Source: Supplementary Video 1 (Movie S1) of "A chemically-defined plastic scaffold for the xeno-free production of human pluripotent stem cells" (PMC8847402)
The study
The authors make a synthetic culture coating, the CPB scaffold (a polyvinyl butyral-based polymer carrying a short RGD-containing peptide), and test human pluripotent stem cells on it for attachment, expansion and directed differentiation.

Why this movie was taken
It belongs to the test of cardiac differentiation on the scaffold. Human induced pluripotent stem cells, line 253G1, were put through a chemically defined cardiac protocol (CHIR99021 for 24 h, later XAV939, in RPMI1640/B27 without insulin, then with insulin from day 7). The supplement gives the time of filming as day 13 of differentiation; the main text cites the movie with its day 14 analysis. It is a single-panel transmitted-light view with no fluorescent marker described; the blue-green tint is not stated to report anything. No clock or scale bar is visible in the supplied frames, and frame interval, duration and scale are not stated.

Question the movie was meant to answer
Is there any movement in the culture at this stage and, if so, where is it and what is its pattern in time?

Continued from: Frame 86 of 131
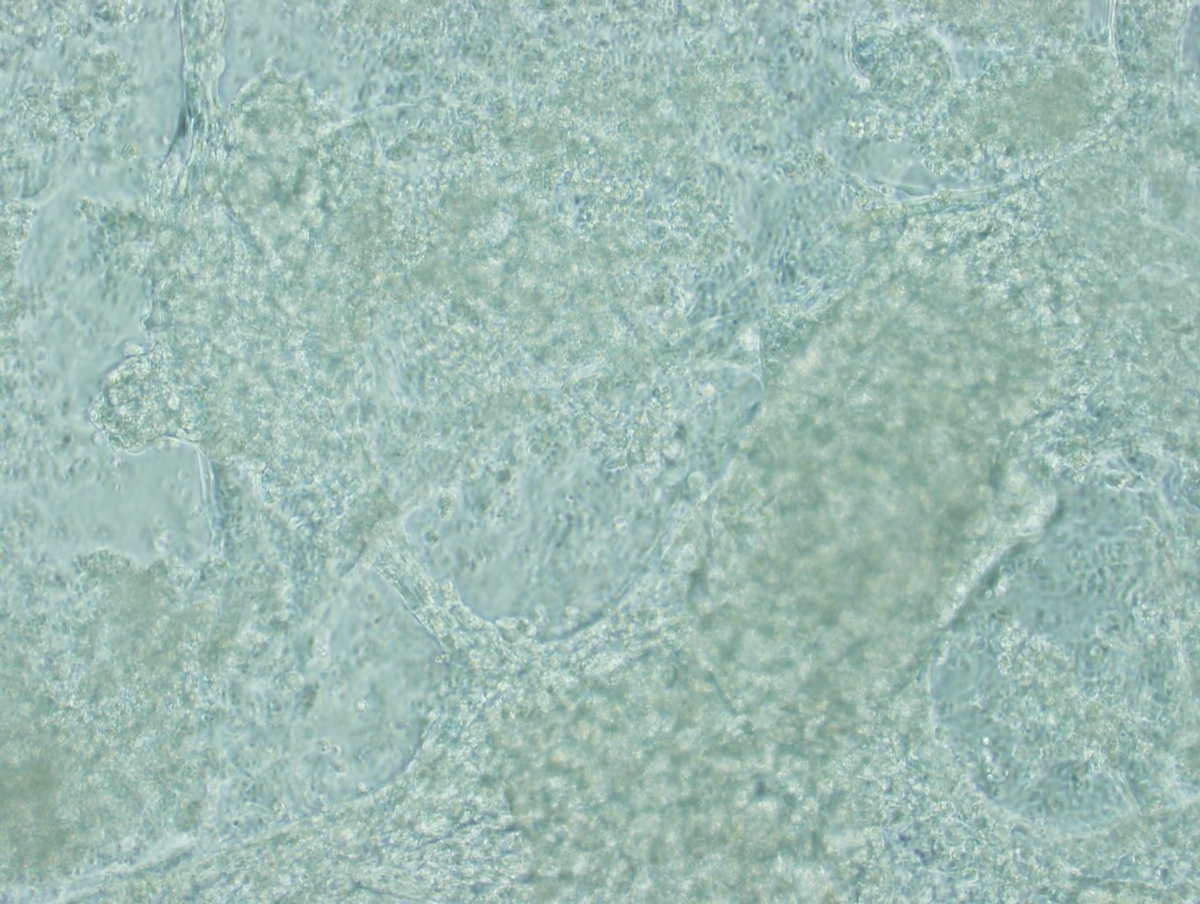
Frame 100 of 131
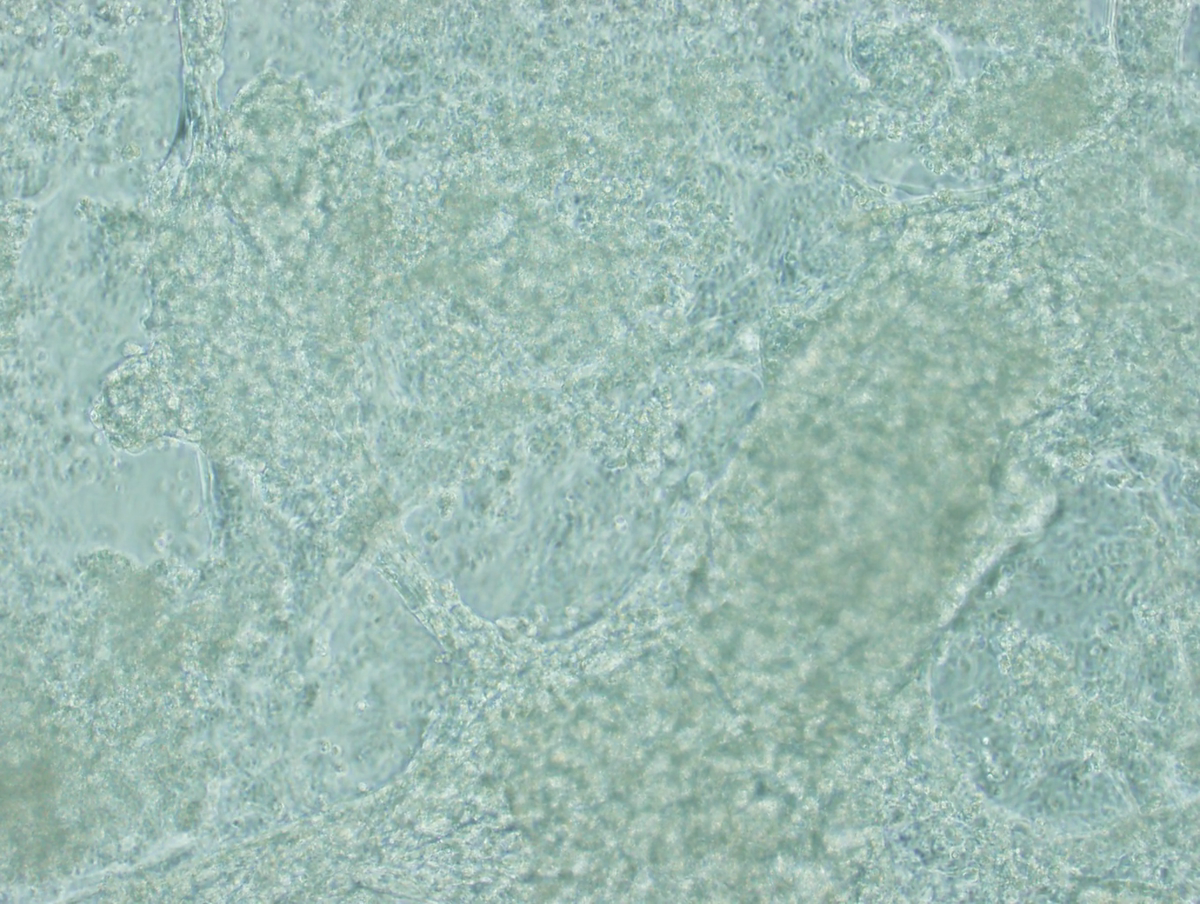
The cardiac tissue is still beating, and this beat shows two distant sites acting in sequence. All is quiet from about frame 89 through 93. At frame 94, 13 frames after the previous onset, the thick central mass shifts away from the broad mound and the mound's corner shortens, drawing the far-side cord toward the mound. The mass peaks at 95, when the cord smears as it reverses. The cord reaches its greatest outward displacement at 96 to 97, by which time the mass is recoiling, and is still about half displaced at 98. Both are nearly at rest by 100.

A fixed order, with the cord one to two frames behind the mass, favours one excitation that spreads between gap-junction-coupled cardiomyocytes. Simple dragging of one site by the other fits poorly, because the middle of the mound between them barely moves and the cord peaks while the mass lets go. The late pull on the cord probably comes from tissue beyond its far end, out of view, so a delayed excitation or slower-contracting cells there remain possible.

At frame 100 the corner's crease is sharper than at 86, which caught incomplete relaxation. The strap, mounds and bare rims keep their resting layout, so attachments and matrix show no visible failure.

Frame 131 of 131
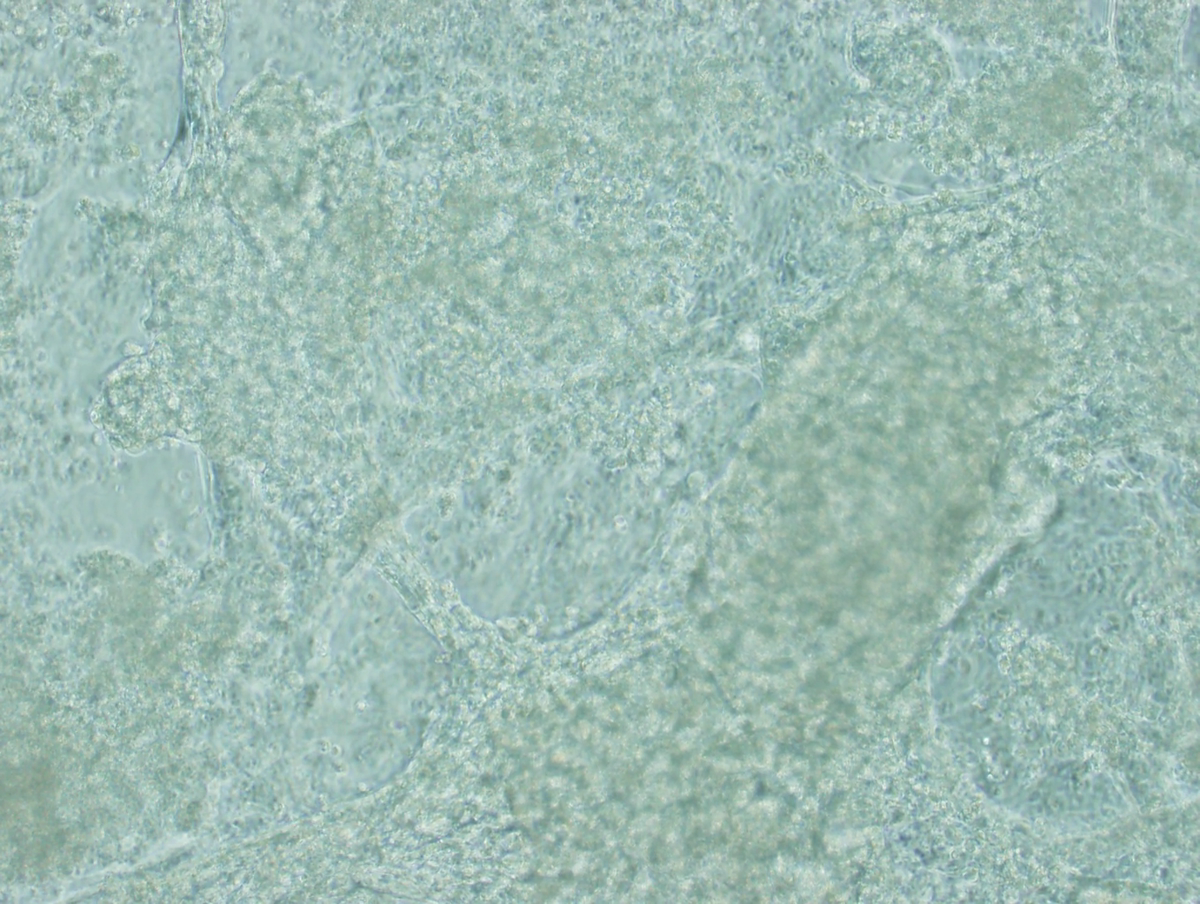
The cardiac tissue completes two more beats and ends the movie relaxed. In the first, the thick central mass begins to move at frame 106 and peaks at 107, and the far-side cord is pulled out at 108 to 109. In the second, the mass moves at 120, peaks at 121 and is nearly back by 124, while the cord peaks at 122 to 123 and recoils by about 126. Mass, strap, cord and bare rims then stay quiet through 131, close to their places at frame 100. Crossbridge force thus appears to rise and fall quickly, followed by a longer diastole-like pause.

The record now holds nine beats, in all of which the mass leads the cord. Seven of the eight intervals are 12 to 14 frames; the exception is the pause of about 19 before frame 56. The sizes of the pulls hardly change. One dominant pacemaker with a single hesitation is therefore plausible, and only the mound's own twitch at frames 7 to 9 calls for a second site able to fire alone. Without a frame interval, no rate follows.

Repeated contraction with near-full recoil strongly supports functional cardiomyocytes that stay anchored to the scaffold. Their proportion and calcium handling remain unmeasured.

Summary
The culture behaves as an anchored, contracting tissue. Cardiomyocytes probably generate force in the broad mound, in the thick central mass and in tissue beyond the far end of the cord, while cords, matrix and RGD-based attachments transmit and resist it. In cardiomyocytes generally, each action potential triggers calcium release and actomyosin shortening, then calcium removal permits relaxation; calcium and voltage were not measured here.

The tissue rests through frame 6. The broad mound twitches alone at frames 7–9. Nine beats of the whole tissue follow, starting near frames 10, 23, 37, 56, 68, 81, 94, 106 and 120. Seven of the eight intervals are 12–14 frames; the third is about 19. In every beat the mass and the mound's corner shorten first. The mass shifts away from the mound and the cord is drawn slightly inward. One to two frames later, as the mass relaxes, the cord is pulled away from the mound by nearly half its width. The mass is displaced for two to three frames and the cord for two to three. Beat size hardly changes, and mounds, strap and bare rims at frame 131 match frame 1 without visible tearing.

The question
Yes, the culture moves, and the movie answers most of this clearly. The cord moves furthest, then the corner of the broad mound where it enters, the tissue around the upper end of the central mass, and the mass itself. The strap and bare rims move less, and the middle of the broad mound hardly at all. About two thirds of the field moves measurably in each beat.

In time, brief twitches alternate with longer rest, nearly regularly except for one long pause between roughly frames 43 and 55. This strongly supports spontaneously beating cardiomyocytes. The answer is partial on where force originates, because active and dragged tissue look alike and some pulling tissue lies outside the view. No beats-per-minute rate can be given.

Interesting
First, the tissue activates in sequence. The cord's outward pull follows the mass in all nine beats, by about a tenth of a cycle. Slow conduction through a narrow path, or slower-contracting cells beyond the cord, could explain it. The order is clear, its cause uncertain; fast calcium or voltage imaging at both sites would test it.

Second, the long pause is about 1.5 cycles, not two, so a simple dropped beat fits poorly. Pacemaker slowing or a secondary site's escape beat could explain it; beat-rate variability is studied as a property of such cells (PMC6773847). The cord's lag is shortest in the beat after this pause, which would fit faster spread through rested tissue. That is one beat, so low confidence. Longer recordings with multielectrode mapping would help.

Third, the mound's twitch at frames 7–9 pulled in the strap and cord without the mass shortening, and never recurred alone. A local pacemaker or a beat blocked from spreading could cause it. Moderate confidence that it was separate; it preceded the first full beat by only three frames.

Fourth, the cord recoils quickly, then creeps the last part toward rest. Slow calcium removal or viscoelastic matrix could cause this. Simultaneous calcium imaging and displacement tracking, then passive stretch with myosin inhibited, could separate them.

